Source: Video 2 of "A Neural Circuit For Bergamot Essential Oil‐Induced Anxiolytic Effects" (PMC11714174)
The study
The authors expose male mice to acute restraint stress (ARS, 2 h confined in a ventilated 50 mL syringe), let some inhale 1.0% bergamot essential oil (BEO) for 1 h, and examine anxiety-like behaviour and the activity of neurons from olfactory areas to the anterior cingulate cortex (ACC).

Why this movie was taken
To compare spontaneous activity of ACC GABAergic neurons between treatments. In vivo two-photon imaging through a cranial window in head-restrained GAD2-Cre mice; Cre-dependent AAV-DIO-GCaMP6f in the ACC (green, brighter when calcium rises). Three panels side by side: CON (no stress), ARS, and ARS-BEO. Scale bar 100 µm (the unit prefix is lost in the supplied text). Frame interval and duration are not stated and no clock is printed. The cell type comes from the video's caption; the labels in the frames do not give it.

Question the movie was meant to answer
Does the spontaneous calcium activity of these neurons differ between the three conditions, and if so how?

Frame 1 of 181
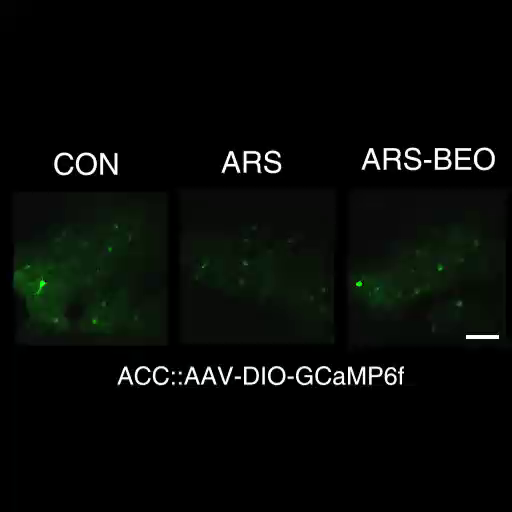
The cells here are GABAergic neurons of the anterior cingulate cortex, the local inhibitory population that controls when neighbouring pyramidal cells fire. GAD2-Cre restricts GCaMP6f to them, so the labelled cells are sparse and the excitatory majority is unseen. When such a neuron spikes, voltage-gated channels admit calcium, GCaMP6f brightens within tens of milliseconds, then fades over several hundred as calcium is cleared. The experiment asks whether restraint stress changes this spontaneous firing, and whether bergamot inhalation after stress alters it again. In other work, chronic stress raises the activity of prefrontal parvalbumin interneurons, while inhibiting such cells acutely or chronically can have opposite behavioural effects (PMC7598911).

In CON, one neuron is bright through its soma and a tapering process, probably a dendrite, amid a diffuse glow likely from neuropil and out-of-focus cells; the dark gap below is probably a blood vessel. ARS holds only dim somata, while ARS-BEO has one very bright soma and a few moderate ones. This opening picture is coarsely compressed, so faint somata and smooth glow do not show that the cells are silent.

A single frame cannot separate high calcium from high indicator expression, and these are different fields, so baseline brightness does not rank the treatments. Rises and decays within each cell will be the evidence.

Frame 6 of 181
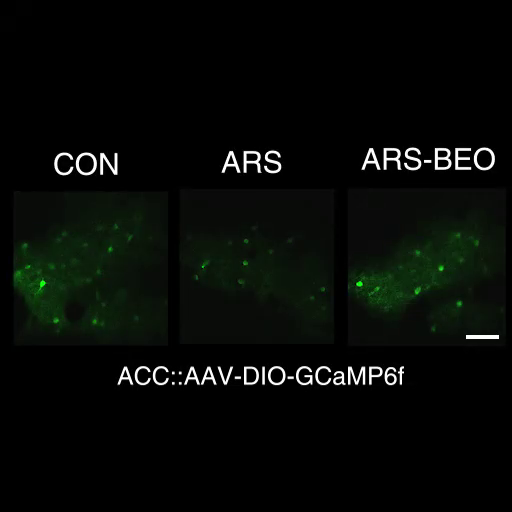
In the bergamot-exposed animal, GABAergic neurons and their neuropil appear to begin a shared calcium rise in the current frame. The soma at the band's lower edge roughly doubles in brightness, an upper soma, an upper-band soma and the soma beside the brightest cell rise with it, and the neuropil becomes bright and granular around them. Shared input to dendrites, axons and cell bodies could do this, but only a later decay would prove it. Before that step, somata in all three animals simply become clearer together. Separate brains have no reason to fire in step, so that part is most likely the video's compression settling. It cannot explain the last step, because CON and ARS neuropil do not jump with it.

What is now readable is the labelled population. CON has scattered somata around the bright neuron with its process, ARS has fewer distinct cells, and ARS-BEO has several somata within a band of neuropil. The brightest CON and ARS-BEO neurons stay bright throughout, which fits sustained firing, strong expression or an unhealthy, calcium-loaded cell. The brightest ARS-BEO cell hardly varies, so it reports little about moment-to-moment firing.

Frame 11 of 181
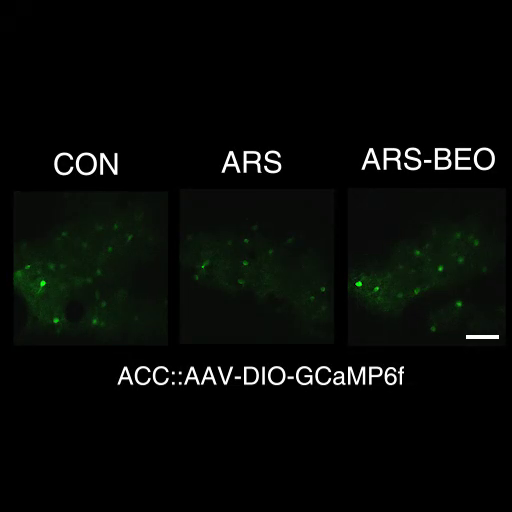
In the stressed, bergamot-exposed animal, GABAergic neurons complete their first shared calcium transient. The lower-edge soma peaks about two frames after the neuropil jump and then loses more than half its signal by the current frame, the decay my last note asked for. The rise probably reflects a burst of spikes opening voltage-gated calcium channels, and the fall reflects pumps and buffers clearing calcium once firing slows. The upper somata and the neuropil decay in the same few frames, so this is a population event rather than one cell firing alone. Its cells keep somewhat different time. The soma beside the brightest cell and the central soma peak one frame after the lower-edge soma; the first falls back to its starting level and the central soma drops below its own. The tissue barely moves, so a focal change is a weaker explanation.

In CON, a few peripheral somata dim along with the diffuse glow and dark gaps sharpen, so a focal shift is as likely as calcium decay. ARS somata stay nearly steady, with no clear transient. This interval is too short to rank treatments.

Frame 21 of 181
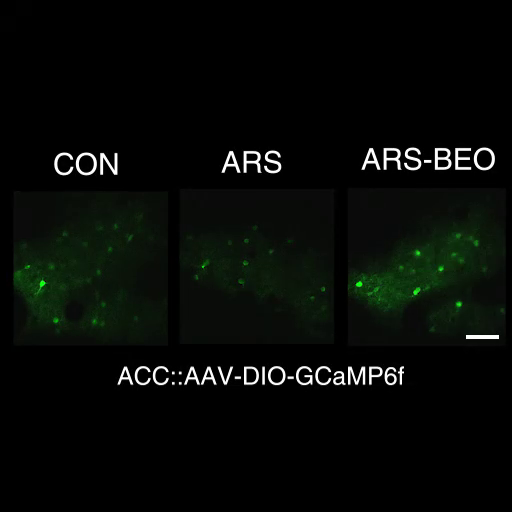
In the bergamot-exposed animal, many GABAergic neurons become active together again after a quiet stretch. The neuropil starts to lift one or two frames before the current one and peaks now, while the lower-edge soma fires a second transient about as large as its first and the upper soma roughly doubles with several fainter cells. Shared excitatory or neuromodulatory drive, perhaps linked to arousal or movement, could recruit them and fill their dendrites and axons with calcium. Recruitment is uneven: the central soma rises by about half, and the soma beside the brightest cell, which had dimmed, is only back to its earlier level. That, and the lack of a matching jump in the other animals, argues against a video-wide brightness change, and the tissue hardly moves.

The ARS animal gives its first credible transient: one lower central soma doubles within a frame or two, then largely fades by now. One upper soma rises slightly with it, but the neuropil does not, so no wide group was recruited. CON neurons stay nearly steady. One repeated event in one animal does not establish a treatment effect.

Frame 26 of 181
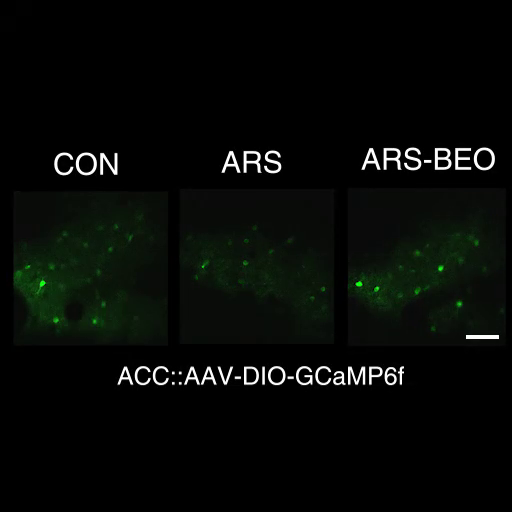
The population event in the bergamot-exposed animal is ending, but its GABAergic neurons do not fall silent together. Neuropil calcium drops steadily across the band, and the lower-edge and upper somata decay with it, as expected when shared drive wanes and pumps clear calcium. Meanwhile, the soma beside the brightest cell peaks two frames after the neuropil, then eases, and a small soma across the dark gap rises and fades with it. The larger soma across the gap peaked with the neuropil and is already decaying. The central soma strengthens for a few frames as its neighbours dim. These cells probably receive different inputs, or some were released from inhibition by other GABAergic cells, though the movie cannot show those connections. The tissue barely moves, favouring true transients.

In ARS, the lower central soma has returned to baseline and nothing else stirs. CON somata remain mostly steady; the late, smooth glow beneath them lacks matching somatic transients and may be out-of-focus signal or compression.

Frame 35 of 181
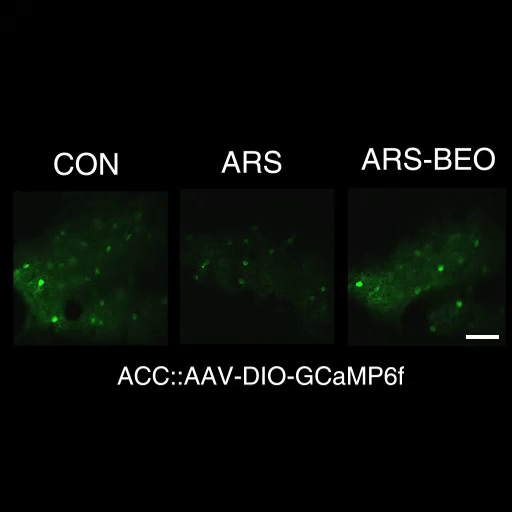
In the bergamot-exposed animal, the GABAergic somata finish decaying, and then a third shared event opens. The soma beside the brightest cell and the lower-edge and upper somata fade stepwise, consistent with calcium clearance after fewer spikes. In the current frame neuropil calcium jumps across the band, most strongly in the granular neuropil around the brightest cells, and the central soma rises with it by about a third. The lower-edge soma, the upper soma, several mid-band cells and the soma across the dark gap gain less. Incoming drive may raise calcium in dendrites and axons at once, with most cell bodies only beginning to spike.

In ARS, the lower central soma brightens weakly from near baseline and flickers while its neighbours remain mostly steady, supporting isolated firing.

CON is busier and harder to read. From early in the interval its glow rises, and a lower soma, upper-right somata and a mid-field soma brighten and fade in turn, peaking at different frames. That staggering suggests some real firing. But the bright neuron loses its process as these cells peak, other somata appear as blurred discs, and the field moves sideways at the end, so a change of plane probably contributes.

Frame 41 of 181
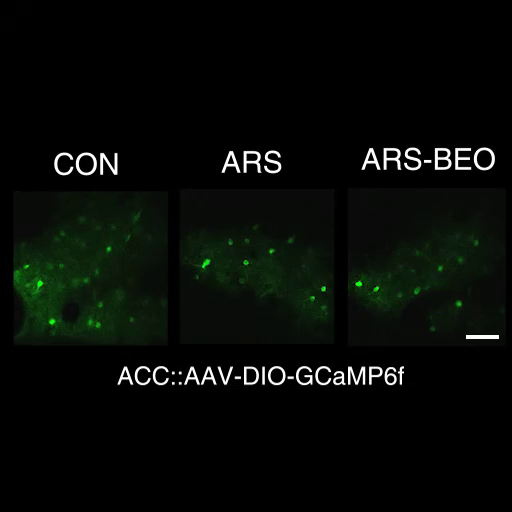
In the stressed animal without bergamot, GABAergic neurons fire as a group for the first time in this movie. The lower central soma leads, more than doubling one frame early as far-right cells and neuropil begin to lift, then falls to baseline just as the left soma, two upper somata and a cluster at the far right jump together. Neuropil and fine processes brighten too. Shared excitatory or neuromodulatory drive probably recruits them. The somata barely move sideways, but a shift in depth could contribute, especially to that sudden dimming. Isolated firing therefore no longer describes this animal.

In the bergamot-exposed animal, the neuropil rise now recruits somata more fully. The soma beside the brightest cell climbs for several frames and is still above its starting level, the lower-edge soma rises modestly and returns, and an upper soma and a narrow mid-band soma flare briefly. The central soma, first to rise, drops early and stays low. Neuropil calcium then declines, suggesting input wanes before every cell has cleared its calcium. The tissue moves by about 3 µm mid-event, so focus may add a little.

CON's neuron regains its process, then partly loses it as the tissue shifts, again suggesting focus more than firing.

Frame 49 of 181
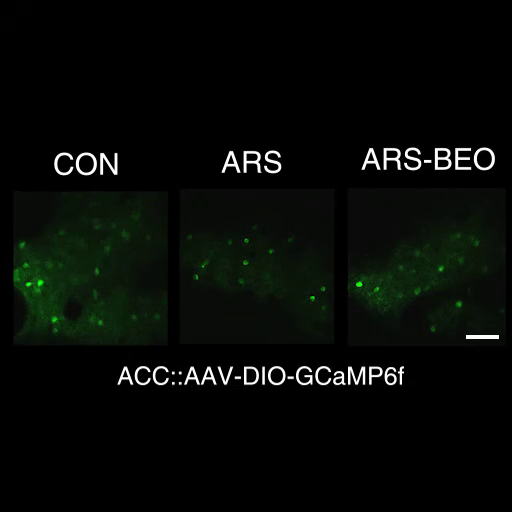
In the stressed animal without bergamot, the group event peaks and then winds down, and its GABAergic neurons leave it at different rates. Around the peak, the central soma brightens and the lower central soma recovers, showing a short process. Neuropil calcium then drops abruptly, while the left soma fades stepwise to a small remnant, as expected when shared drive stops and somata clear larger calcium loads more slowly. An upper-middle soma, one far-right soma with a fine process and a soma near the top left instead gain brightness as neighbours fade, so these cells probably receive separate input. The field jumps sideways by about 6 µm for one frame at the peak, so depth change may exaggerate it, but the event began three frames before and outlasts the jump.

In the bergamot-exposed animal, neuropil and somata first subside, then neuropil calcium begins to climb again across the band. The central soma and the soma beside the brightest cell gain only a little, and the lower-edge soma not yet.

In CON, a soma appears beside the bright neuron late in the interval, briefly and then more strongly in the current frame, as that neuron's process and several other cells vanish and the field lies displaced. That favours a focal shift over firing.

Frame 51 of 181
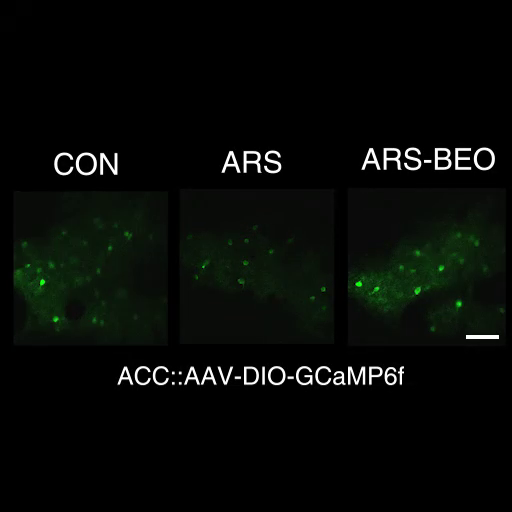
In the bergamot-exposed animal, the neuropil wave now recruits many GABAergic somata. In the first step neuropil calcium rises and the lower-edge soma and a narrow mid-band soma already start up. In the current frame the lower-edge soma doubles over its earlier level, the soma across the dark gap and several upper-band cells brighten together, and the neuropil climbs further. Shared input probably charges dendrites and axons while the most responsive cells spike, then pushes more cells over threshold. The soma beside the brightest cell and the central soma brighten too, so recruitment is broad.

In the stressed animal without bergamot, the group event keeps dispersing. The upper-middle soma and the far-right soma that had outlasted their neighbours now fade, while the lower central soma brightens and shows its process again. Separate firing could explain this exchange, but so could a small depth change.

In CON, the soma beside the bright neuron vanishes over two frames as that neuron's process returns, upper-right cells sharpen briefly and the field slides back. The diffuse glow drops with it. This strengthens the focal-shift reading.

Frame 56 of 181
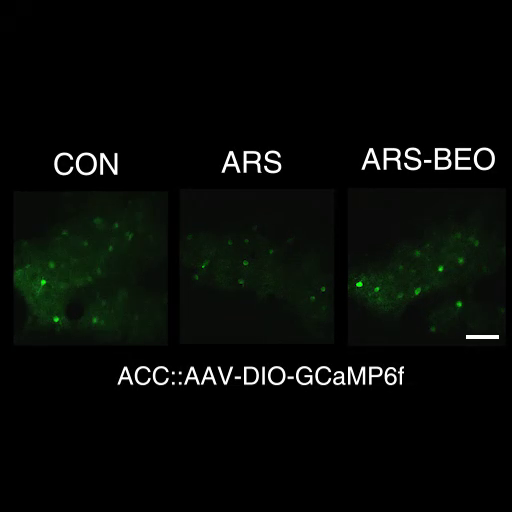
The population event in the bergamot-exposed animal is winding down, and its GABAergic neurons again leave it separately. Neuropil calcium falls first and fastest, already clearly lower after two steps, which suggests shared drive to dendrites and axons is waning. The lower-edge soma holds its calcium one or two steps longer before fading, and the upper-band somata decline gradually, consistent with slower clearance from cell bodies. Against this trend, the soma beside the brightest cell peaks mid-interval with its process visible, then dims, while a soma on the band's far side brightens late. The central soma stays nearly steady. These opposite courses fit separate inputs better than a whole-field shift, though small depth changes remain possible.

In ARS, the lower central soma dims and loses its process within two steps, while neuropil stays low and no new group event forms.

CON cells swap visibility as the diffuse glow rises late: an upper soma emerges while left-edge cells vanish, again favouring focus over firing.

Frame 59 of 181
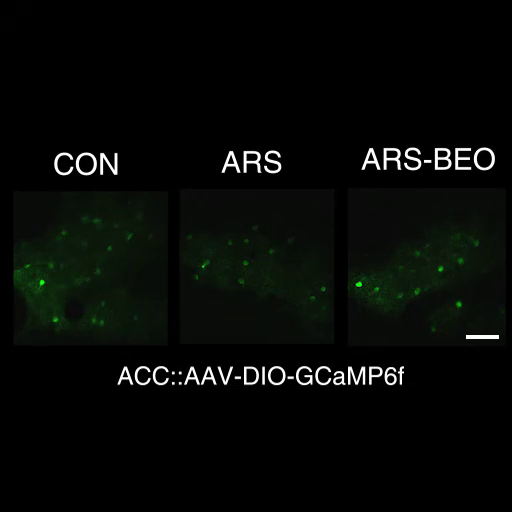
The population event in the bergamot-exposed animal has nearly run its course. Neuropil calcium keeps falling across the band, and the upper-band somata, the lower-edge soma and the soma beside the brightest cell dim with it, as expected when shared input ends and pumps clear residual calcium. Two GABAergic neurons leave late: the soma on the band's far side reaches its peak one step into the interval, and the central soma brightens slightly with it, before both fall. These cells probably received separate or longer drive. The soma across the dark gap changes least.

In ARS, activity stays sparse: the left soma flickers within its usual range and the neuropil stays flat, so no group event is forming.

In CON, the diffuse glow drops, mainly in the last two steps, while cells trade visibility. The left-edge cell sharpens as the soma above the bright neuron fades, and new neighbours appear beside the top and lower-right somata. Tissue moving through the focal plane explains this exchange better than coordinated firing, although falling neuropil calcium could contribute to the lost glow.

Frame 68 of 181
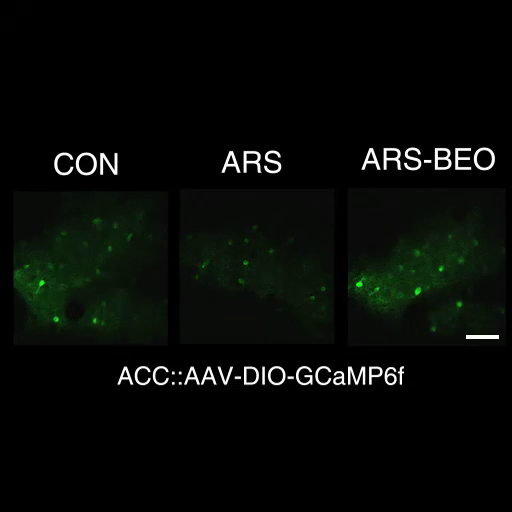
A new population event begins in the bergamot-exposed animal. Its GABAergic neurons stay fairly quiet at first, while neuropil around the brightest cell becomes slightly stronger and the soma beside that cell brightens modestly. Neuropil calcium then jumps across the band in the current frame, and the lower-edge soma nearly doubles as the upper soma and mid-band somata gain signal. Shared drive probably reaches dendrites and axons and pushes these cells to spike within the same step. Recruitment is uneven at this first step: the soma beside the brightest cell, the central soma and the one across the dark gap barely change yet.

In ARS, the left soma and far-right pair end slightly dimmer, and the neuropil stays low, so the network remains quiet.

In CON, two lower somata brighten, fade and brighten again, roughly in step with the diffuse glow. The bright neuron's process returns in the current frame while left-edge and lower-right neighbours weaken, so focus remains a strong explanation, though firing in the two lower cells is possible.

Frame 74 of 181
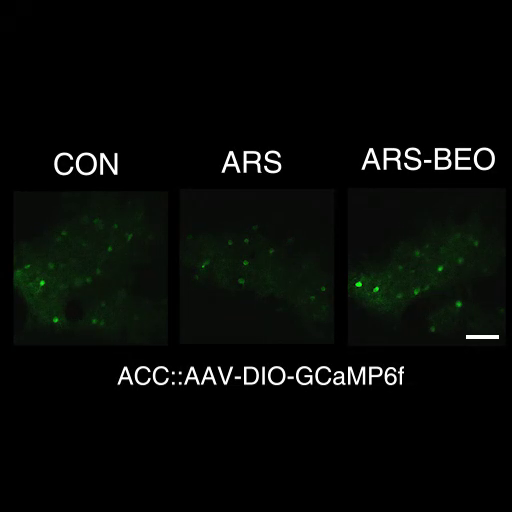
The population event in the bergamot-exposed animal peaks and unwinds, with its GABAergic neurons again on separate clocks. Two upper-band somata join one step after the neuropil jump, then fade gradually as neuropil calcium falls across the band. The soma across the dark gap joins then too, peaks a step later and returns to its starting level. The lower-edge soma holds its signal for several steps and drops only late, which suggests that firing outlasted the shared input or that a large calcium load cleared slowly. The soma beside the brightest cell brightens one step after the jump, briefly shows its process, and stays bright as the others decay, so it probably receives delayed or separate drive. The central soma barely changes.

In ARS, the lower central and upper somata gain modestly while the central soma dims, without a neuropil rise, so no group event forms.

In CON, the bright neuron dims and loses its process as small neighbours emerge, and a lower soma fades, recovers and fades again, still more consistent with focus than coordinated firing.

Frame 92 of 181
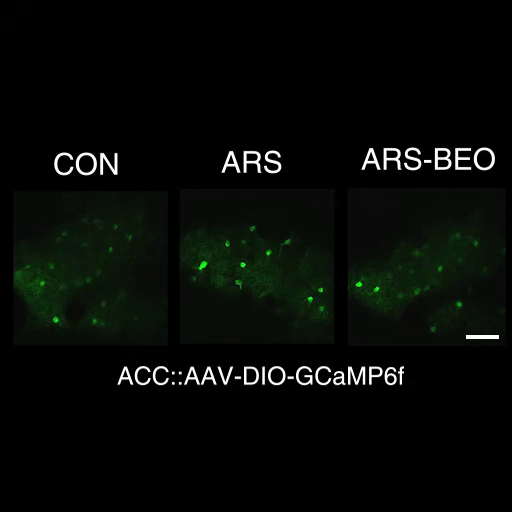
In the stressed animal without bergamot, GABAergic neurons build toward a second group event in stages. The left soma and far-right cells flicker early, and then the left soma and an upper-right soma brighten sharply while neuropil rises only slightly. The main event opens three steps before the current frame: neuropil calcium jumps, the left soma, central soma and far-right cells surge with it, and over the next frames more upper somata, a further far-right cell and the lower central soma with its process join. A few cells were probably driven first, before broader input arrived. The tissue moves about 3 µm at that onset and 7–8 µm two frames later, so animal movement may accompany the drive. In mouse visual cortex, many VIP and parvalbumin interneurons are activated by running (PMC5030095). A depth change may exaggerate the late recruits, but the surge precedes the large shift.

In the bergamot-exposed animal, neuropil and somata stay low, the central soma brightens and then drops late, and the soma beside the brightest cell stays fairly bright.

CON gives its best candidate for shared firing: the bright neuron, a lower soma with fine processes and the diffuse glow rise mid-interval, then fade, without an obvious sideways shift. Focus remains an alternative.

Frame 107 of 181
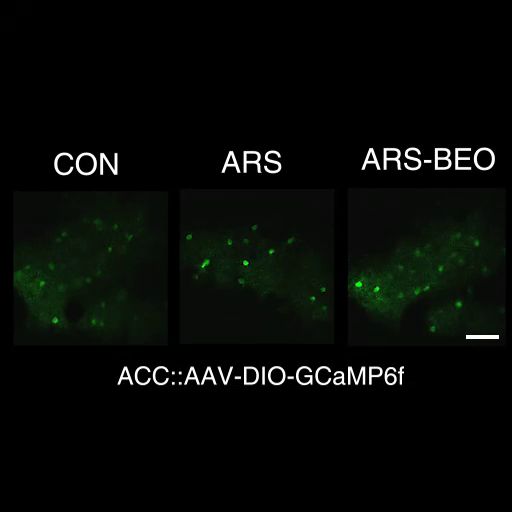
In the stressed animal without bergamot, the GABAergic group event holds as a long plateau and then ends over several frames. During the plateau, the left soma and the cell below it show fine processes, while a small upper soma, the topmost soma and the lower central soma brighten and fade at different times, which fits separate firing. Neuropil calcium starts to slip after about eight frames and falls fastest in the last two, when processes vanish and far-right somata dim. The upper-right soma does the reverse, dimming as the plateau begins and brightening as it ends. Inhibition from other GABAergic cells could explain that. The field also lies displaced by 6–11 µm through the plateau and returns in the last two steps, so a different depth may hide this cell and reveal others. In other work, running shifts the imaged plane by up to 5–8 µm and can mimic activity (PMC7318612). The neuropil decline starts before the tissue returns, which favours fading drive.

In the bergamot-exposed animal, neuropil calcium climbs late and several band somata strengthen, probably opening another population event.

In CON, the lower somata flanking the dark gap trade brightness, so coordinated firing remains unproven.

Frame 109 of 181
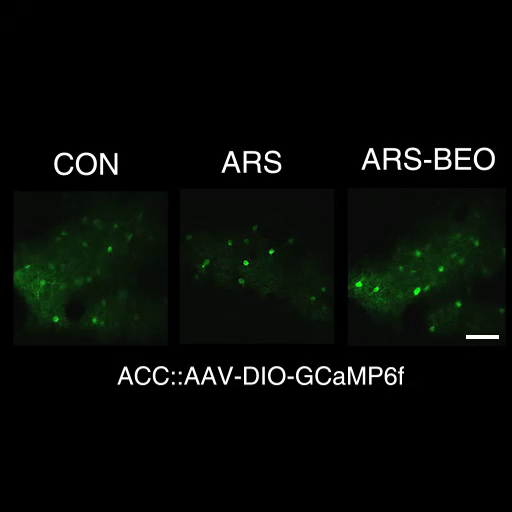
In the control animal, GABAergic processes and neuropil now give one of the better candidates for shared activity. The soma inside the diffuse glow brightens and shows a thin sideways process, and fine vertical processes appear below it in the current frame as neuropil rises across the field. An upper-right soma brightens over both steps, and the soma beside the dark gap also gains. Shared input could fill these processes with calcium. The tissue moves only about 2 µm sideways, but a depth change could expose processes already there and raise the glow together.

The bergamot-exposed animal confirms the population event suspected in my last note. Neuropil calcium jumps in the first step as the lower-edge soma flares to twice its level and the upper and mid-band somata join, then eases while the lower-edge soma stays bright, so the cell body again outlasts the shared wave.

In ARS, the left, topmost-left and far-right somata keep decaying after the group event although the field has settled back, as expected of calcium clearance. The upper-right and lower central somata brighten, consistent with separate firing or a lingering focal change.

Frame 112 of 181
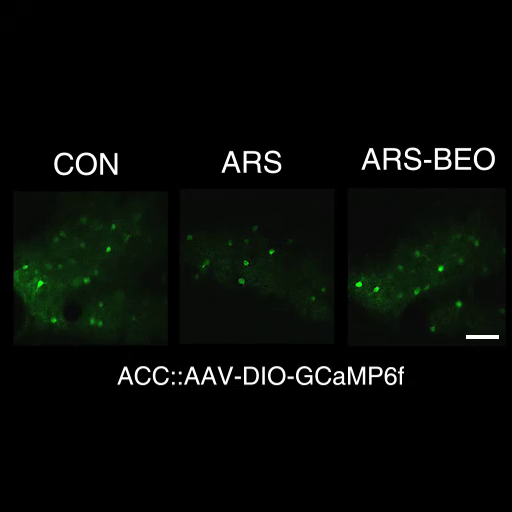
The population event in the bergamot-exposed animal is winding down in the order seen before, shared input first and cell bodies later. Neuropil calcium drops in the first step while the lower-edge GABAergic soma is still bright; that soma dims sharply one step later as its remaining calcium is cleared. The upper soma fades with it. The central soma does the opposite, rising by about a third as the others decay and staying strong, so it probably receives delayed or separate drive. The soma beside the brightest cell, which rose with the wave this time, dips and partly recovers. The tissue shifts by about 2 µm in the first step, a small depth change that could add to these differences.

In CON, the soma in the glow becomes very bright in the first step, with several processes visible at once, as if a burst had filled its dendrites. The field then slides about 5 µm, the processes thin, the dark gap sharpens and other somata appear or fade. The soma's brightening precedes that slide, so firing is plausible, but its later brightness may depend on the new plane.

In ARS, the lower central and topmost-left somata gain while the central soma dims, without a clear neuropil jump, so no new group event forms.

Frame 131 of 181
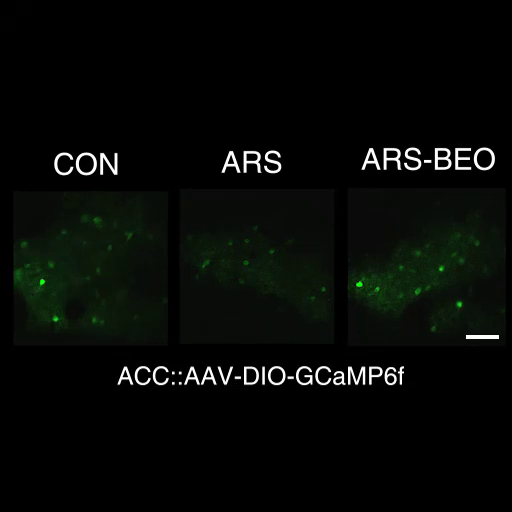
In the control animal, the glow around the bright GABAergic neuron keeps its signal for most of the interval, then loses about a third of it in the last step. The neuron, its process and the soma beside the dark gap dim in that step too, as if shared dendritic and axonal activity had stopped. But the whole field had been displaced since the glow rose, and it slides partly back one frame before the drop, so a focal change remains at least as likely. The slow exchange before it, with upper-right cells fading while a broad upper soma emerges, also fits tissue drift.

In ARS, the lower central, topmost-left and upper-right somata fade and the central soma later weakens, leaving sparse activity and no group event.

In the bergamot-exposed animal, the central soma loses its calcium slowly and unevenly after the last event, with rebounds, which suggests repeated small bursts rather than one long transient. The soma beside the brightest cell fluctuates, weakens later and dips in the current frame. Neuropil lifts only slightly mid-interval, with a small gain in a few somata, so any shared drive is weak. The lower-edge soma fades and ticks up at the end without a neuropil jump.

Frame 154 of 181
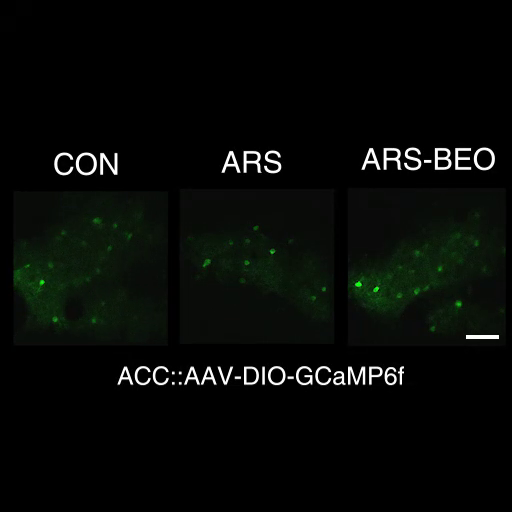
In the stressed animal without bergamot, GABAergic neurons fire a third group event, and its cells peak in sequence. The left soma, upper-right soma and upper far-right cell flare first as neuropil calcium rises. The lower far-right cell and a small upper soma strengthen next and the central soma last, while the left soma is already fading. The field moves little, so shared drive followed by cell-specific firing explains this order better than a single focal jump. Most then dim, and the left and upper-right somata partly recover by the current frame.

In the bergamot-exposed animal, shared activity stays weak. The lower-edge soma quickly dims and the central soma loses much of its signal. A small joint rise of neuropil and mid-band somata passes early and fades within a few frames. The soma beside the brightest cell instead climbs gradually from its earlier dip while the neuropil stays flat, consistent with accumulating spikes under local or separate drive.

In CON, an upper-right soma brightens with the diffuse glow, then fades as the glow drops, a plausible transient since its neighbours hold position. Early losses of other cells still suggest focal drift.

